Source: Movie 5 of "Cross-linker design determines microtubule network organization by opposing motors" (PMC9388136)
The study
The authors mix purified tubulin with two human mitotic motors in a cell-free assay and film the networks that form. KIF11 (kinesin-5) is a symmetric, plus end-directed cross-linker; HSET (kinesin-14) is an asymmetric, minus end-directed one. Docetaxel promotes nucleation and stabilises the microtubules.

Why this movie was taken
To follow single microtubules of known polarity inside a network made from 35 µM tubulin, 40 nM HSET (mBFP-tagged) and 5 nM KIF11 (mGFP-tagged). Magenta is the bulk tubulin (CF640R). White is the sparse added polarity-marked microtubules (AlexaFluor568), each with a bright minus end and a dimmer plus end. The motors are not shown. White circles are manual tracking marks on selected minus ends. Three cropped regions, a, b and c, are side by side. Confocal, thin (20 µm) chamber; the related figure uses maximum projections. The clock runs 0 to 15 min over 16 frames, about 1 min apart; the stage of assembly at 0 min is not stated. Scale bar 10 µm.

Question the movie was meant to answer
Do individual marked microtubules move within the mixed-motor network, and if so, which end leads and how steady is the motion?

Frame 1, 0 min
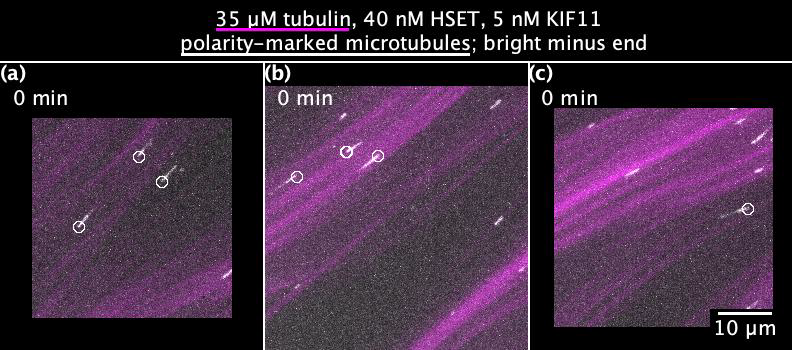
Microtubules in this cell-free network have already gathered into long, roughly parallel bundles, separated by tubulin-poor gaps. Docetaxel promotes their nucleation and stabilises them, so sustained movement of a marked filament should mainly report transport rather than turnover.

The motors set up a contest. KIF11 is a tetramer with motor pairs at both ends; from other work, it walks toward both plus ends of an antiparallel pair, driving each microtubule minus end first. HSET holds one microtubule by its tail and walks toward the minus end of another, which would slide antiparallel partners plus end first. Parallel partners should mostly just be held together: KIF11 moves them little along their axis (PMC10987665), and a fly kinesin-14 keeps them locked (PMC7244531), though human HSET may differ. HSET is in eightfold molar excess here, but concentration alone does not say which motor dominates the forces.

The sparse marked microtubules lie along the local bundle axis, consistent with incorporation into the network. The three tracked minus ends in region a all point the same way, whereas in region b two neighbours in one bundle point in opposite directions. At least that bundle therefore has mixed polarity, providing possible antiparallel overlaps for sliding. A single frame cannot show motion; the coming ones will test whether these filaments travel, and which end leads.

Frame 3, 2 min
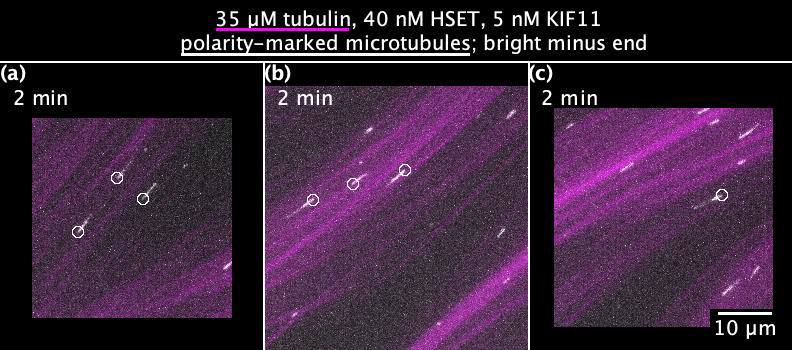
Marked microtubules are now clearly being transported along the network, with different speeds and directions. In region a, two filaments advance minus end first by roughly 5 µm in 2 min, in both 1-min steps, while a third with the same orientation barely moves. Such different speeds among similarly oriented neighbours argue against simple drift and probably reflect differences in local partners or motor engagement.

In region b the whole bundle also shifts sideways, so relative motion is more telling: the two oppositely oriented neighbours separate, their minus ends moving about 4 µm further apart. Each leads with its minus end relative to the other, as expected for KIF11-driven antiparallel sliding despite the HSET excess, though the motors are not visible.

The tracked filament in region c moves mostly in the second minute, about 3 µm plus end first. Its nearest marked neighbour instead makes a similar run in the first minute and then stops, so the two are not simply carried together. Others deeper in the bundle above do travel the same way as the tracked filament. HSET could drive this move, but carriage by unmarked local microtubules is equally plausible.

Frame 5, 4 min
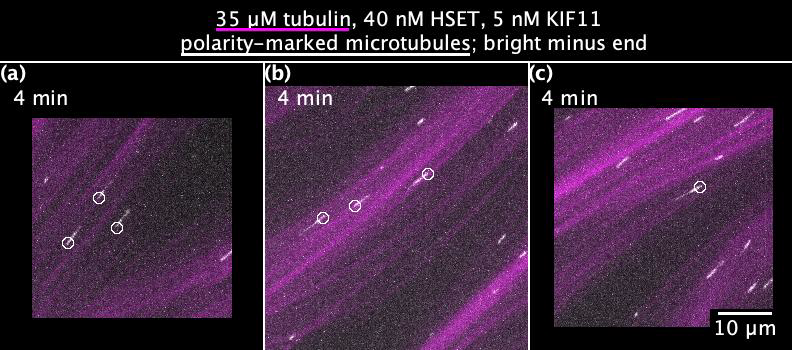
Minus-end-leading transport persists. In region a, two marked microtubules travel about 5 and 7 µm minus end first, while the third covers under 3 µm, mostly in the first minute. The faster pair averages roughly 40–60 nm/s, above the roughly 27 nm/s at which human KIF11 slides isolated antiparallel pairs (PMC10987665). Carriage by microtubules that are themselves sliding may add to the speed, as may different assay conditions.

In region b the bundle again shifts sideways by about 3.5 µm, but the oppositely oriented pair keeps separating steadily, by nearly 5 µm. The third filament and the middle one have minus ends facing each other; these close by nearly 2 µm in the first minute, then almost stall. In both pairs, each filament leads with its minus end relative to its partner, strengthening the case for KIF11-driven sliding. The stall probably reflects local cross-linking or opposing HSET.

In region c the tracked filament makes another run of about 4 µm plus end first, then moves mainly sideways, slipping about 1 µm back toward its minus end. In that run its nearest marked neighbour goes the same way only half as far, and marked filaments below it move mainly sideways. All share the sideways shift, but carriage by the whole network cannot explain the run along the axis; HSET-driven sliding or transport by a few local microtubules could.

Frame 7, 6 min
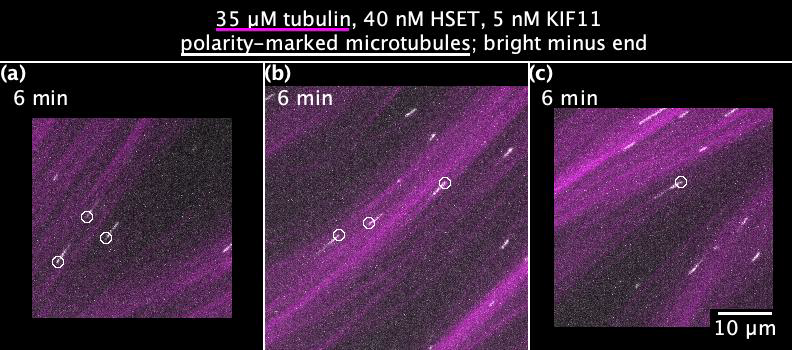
Transport continues but becomes less even. In region a, all three similarly oriented microtubules still advance minus end first, covering about 4, 4 and 3 µm (roughly 25–35 nm/s). The earlier leaders slow while the former laggard speeds up, so grip on the network changes filament by filament. Untracked marked filaments do not follow them, so this remains relative sliding rather than drift.

In region b, antiparallel separation has nearly stalled: the middle and far filaments move apart by only about 1 µm, almost all in the second minute, and the facing minus ends close by a few tenths of a micrometre at most. The bundle still shifts sideways by 3–4 µm, so it is still under force. Tighter cross-linking, opposing HSET or loss of antiparallel overlap could each slow the sliding.

In region c, the tracked filament runs nearly 4 µm plus end first, then moves sideways and about 1 µm back. A marked filament in the bundle above shares the sideways shift but moves the opposite way along the axis, while two others creep the tracked one's way at a more even pace. Carriage by the whole network again does not suffice; HSET-driven sliding or carriage by a local group of microtubules remains possible.

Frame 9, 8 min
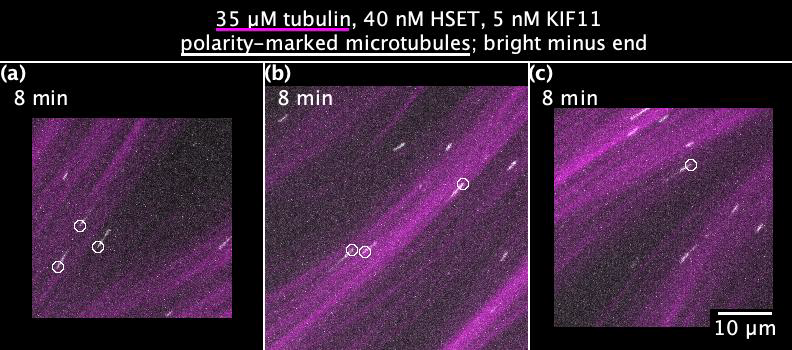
Antiparallel sliding in region b has resumed, so the earlier near-stall was a pause. The oppositely oriented middle and far filaments separate by about 6 µm, evenly over both minutes, while the facing minus ends close by about 4 µm, more of it in the second minute. Both pairs again slide minus end first relative to each other, at about 35–50 nm/s, as KIF11 would drive. This favours a temporary brake, such as cross-linking or opposing HSET, over permanent loss of overlap. The nearly converging minus ends still lie on separate tracks, so unmarked microtubules may transmit the force.

In region c, the tracked filament reverses, advancing roughly 3 µm minus end first. The nearest marked filament moves the other way along the axis, although one farther into the bundle above shifts nearly 2 µm in the same direction. A switch towards KIF11-dominated sliding could explain the reversal, as could carriage by different local partners.

In region a, transport slows further: two filaments advance about 2 µm minus end first and the third under 1 µm.

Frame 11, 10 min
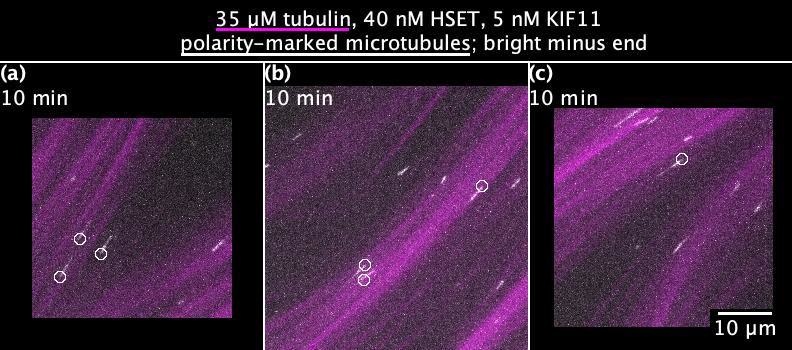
Antiparallel sliding in region b runs steadily, and the facing pair now passes: their minus ends draw level near 9 min and sit about 2 µm beyond each other by 10 min, at roughly 30 nm/s. The middle and far filaments separate by nearly 6 µm, evenly over both minutes (about 50 nm/s). Both pairs keep sliding minus end first, as expected for KIF11. The passing filaments lie over a micrometre apart sideways, too far for one motor to bridge, so unmarked microtubules probably transmit the force while the bundle as a whole moves sideways.

In region a, sliding is uneven. Two filaments advance about 2 µm in the first minute, then slow or slip back slightly, while the third stalls first and advances about 1 µm afterwards. Such asynchronous pausing suggests local changes in motor engagement or braking.

In region c, the minus-end-first run has stopped. The filament moves mainly sideways toward the neighbouring bundle, as nearby marked filaments also shift, suggesting carriage by the deforming network.

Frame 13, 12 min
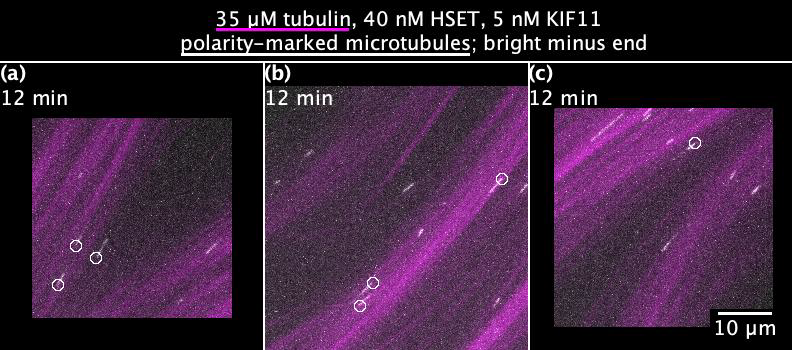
Antiparallel sliding in region b continues and speeds up slightly. The oppositely oriented middle and far filaments separate by about 7 µm, at roughly 60 nm/s with no pause. The pair that has already passed separates another 2.5 µm, more slowly but in both minutes. Relative to its partner, each filament still leads with its minus end, as expected for KIF11. One of the passing filaments moves slightly backward in the chamber while the bundle shifts sideways, so the surrounding microtubules probably carry it as they slide.

In region c, minus-end-first transport resumes, about 2.5 µm in the first minute and 1 µm in the second, with some sideways movement. The filament now lies at the edge of the neighbouring bundle, where a marked filament 3–4 µm away moves the opposite way along the axis by about 2 and then 1 µm. This is what sliding between antiparallel partners would give, with KIF11 pulling, although that neighbour's polarity is unclear.

Region a stays slow and uneven: the three filaments gain only 1–1.5 µm net. One slips back about 1 µm before advancing 2 µm, suggesting that motors lose and regain grip, or briefly oppose each other.

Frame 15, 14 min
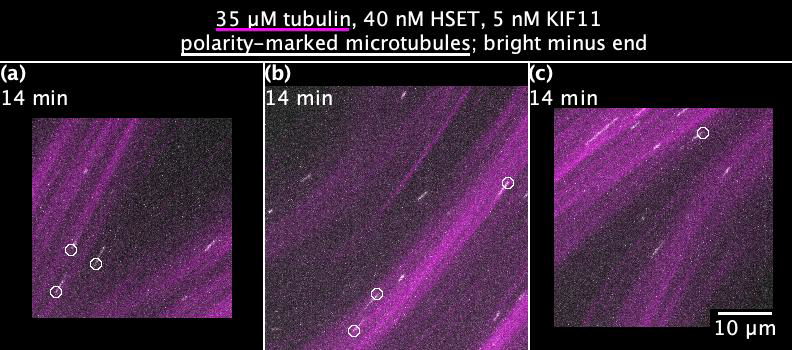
Opposite-polarity microtubules in region b still slide apart, but more slowly. The middle and far filaments separate by about 3 µm in the first minute and just over 1 µm in the second (roughly 50, then 20 nm/s), because the far one stops and even slips back slightly while the middle one keeps advancing minus end first. The pair that has passed parts steadily by another 3 µm, so the slowing is local. An untracked marked filament in the same bundle travels 8–9 µm in the middle one's direction, showing that neighbours can move at very different speeds.

In region c, the filament advances about 2 µm minus end first, then almost stops. The neighbouring marked filament keeps moving the other way, by 2–3 µm, as antiparallel sliding at the bundle's edge predicts.

In region a, all three barely move at first, then advance about 1 µm minus end first together. Shared carriage or a common release of braking could explain this.

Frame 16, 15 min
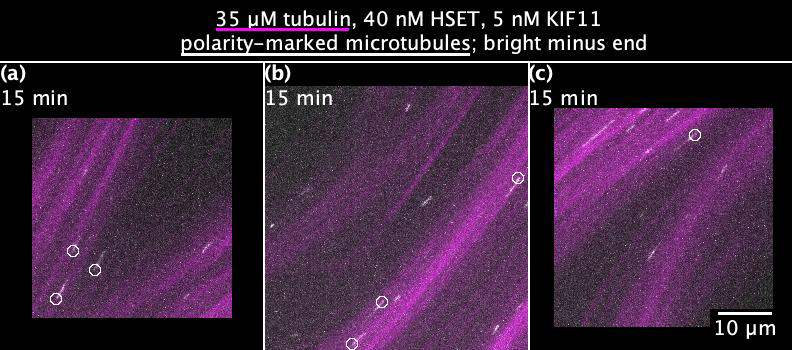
Opposed sliding in region b recovers. The far filament restarts, so it and the oppositely oriented middle one each advance about 2 µm minus end first, separating by nearly 4 µm (about 65 nm/s). The earlier slowing was therefore another temporary brake. The passed pair parts by only about 1.5 µm, because one member shifts mainly sideways with the bundle while its partner pulls away.

In region a, two filaments gain about 1 µm minus end first while the third stays put, so last minute's joint advance does not reflect lasting coupling.

In region c, the filament slips back about 1.5 µm, plus end first. Its marked neighbour moves the same way by a similar distance, so carriage is as plausible as HSET pulling.

Overall, marked microtubules do move, mostly minus end first, but with pauses and reversals. Five of the seven tracked filaments have made net minus-end-first progress; the third in region b leads that way only relative to its oppositely oriented partner, and the one in region c has not recovered its early plus-end-first run. This fits KIF11-dominated sliding despite the HSET excess, with HSET or passive cross-links probably supplying resistance; unseen motors leave that unproven.

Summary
Two cross-linking motors act within bundles of stabilised microtubules. KIF11 is expected to push antiparallel microtubules apart minus end first, while HSET is expected to drive the opposite motion. The bundles were already assembled at 0 min, and they kept sliding internally and shifting sideways until 15 min.

In region b, two oppositely oriented microtubules moved from about 6 to 44 µm apart (roughly 40–45 nm/s on average), pausing at 4–6 min and slowing around 14 min. A third and the middle one approached each other, passed near 9 min and ended about 9 µm beyond each other.

In region a, three similarly oriented microtubules moved minus end first. The two fastest covered 10–12 µm by 4 min, but only about 1–2 µm from 12 to 15 min.

In region c, one microtubule moved about 10 µm plus end first in three bursts between 1 and 5 min, slipping back between bursts, then mostly minus end first along its bundle, regaining about 7–8 µm by 15 min with stops and a late slip, while also moving sideways. This pattern fits KIF11-dominated sliding against variable resistance.

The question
Marked microtubules do move, and the minus end usually leads; region b's opposed sliding keeps its direction, but speed is unsteady everywhere. The movie answers these points clearly for the tracked filaments. Region b is strongest: opposite-polarity partners separate from 0 to 15 min, and two pass each other between 8 and 12 min, so shared drift cannot explain it. Region a shows unequal speeds (0–4 min) and slowing (8–15 min). There are two exceptions. The filament in region c runs plus end first at 1–5 min and ends about 3 µm behind its start along the axis. The third filament in region b leads minus end first only relative to its oppositely oriented partner; in the chamber it drifts about 3 µm the other way.

The cause is only partly answered. The direction fits KIF11 despite the HSET excess, but the motors are unseen, only seven filaments are tracked, and carriage by surrounding microtubules contributes. Separation in region b also exceeds the roughly 27 nm/s of isolated human KIF11-driven pairs (PMC10987665), as expected if sliding adds up along a bundle, though assay conditions may differ. HSET is probably more than a brake: in the companion Movie 3, with the same tubulin and KIF11, no bundles appear without HSET over 60 min, whereas 40 nM gives bundles and 100 nM asters. HSET may therefore gather the microtubules that KIF11 slides.

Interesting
1. Same-polarity microtubules diverge. In region b, the third and far filaments, both pointing the same way, move from about 15 to 34 µm apart, because the far one advances about 16 µm while the third makes no net advance. The bundle may be stretching, or their local partners may differ. The divergence is clear, the cause uncertain. Mapping speed against position and local polarity, with denser marking, would test this.

2. Bundles move sideways, turn and close gaps. In region b, both bundles shift the same way, the tracked one by about 20 µm and its neighbour by about 6 µm, so the gap between them falls from roughly 33 to 19 µm by 12 min. Bundle orientation also turns by about 10–15° over the movie, in the same sense in all three regions. Cross-links may pull bundles together, or extending bundles may buckle. I am fairly sure of the approach, less of the cause; chamber flow is possible. Tracer beads and KIF11 inhibition would help.

3. Slowing is regional. Region a slows while region b keeps sliding, so, if both come from one chamber, global ATP depletion is unlikely. Local polarity sorting, leaving fewer antiparallel overlaps, or more braking could explain it. This is tentative. Imaging both motors alongside marked microtubules, and varying the HSET dose, would distinguish these.

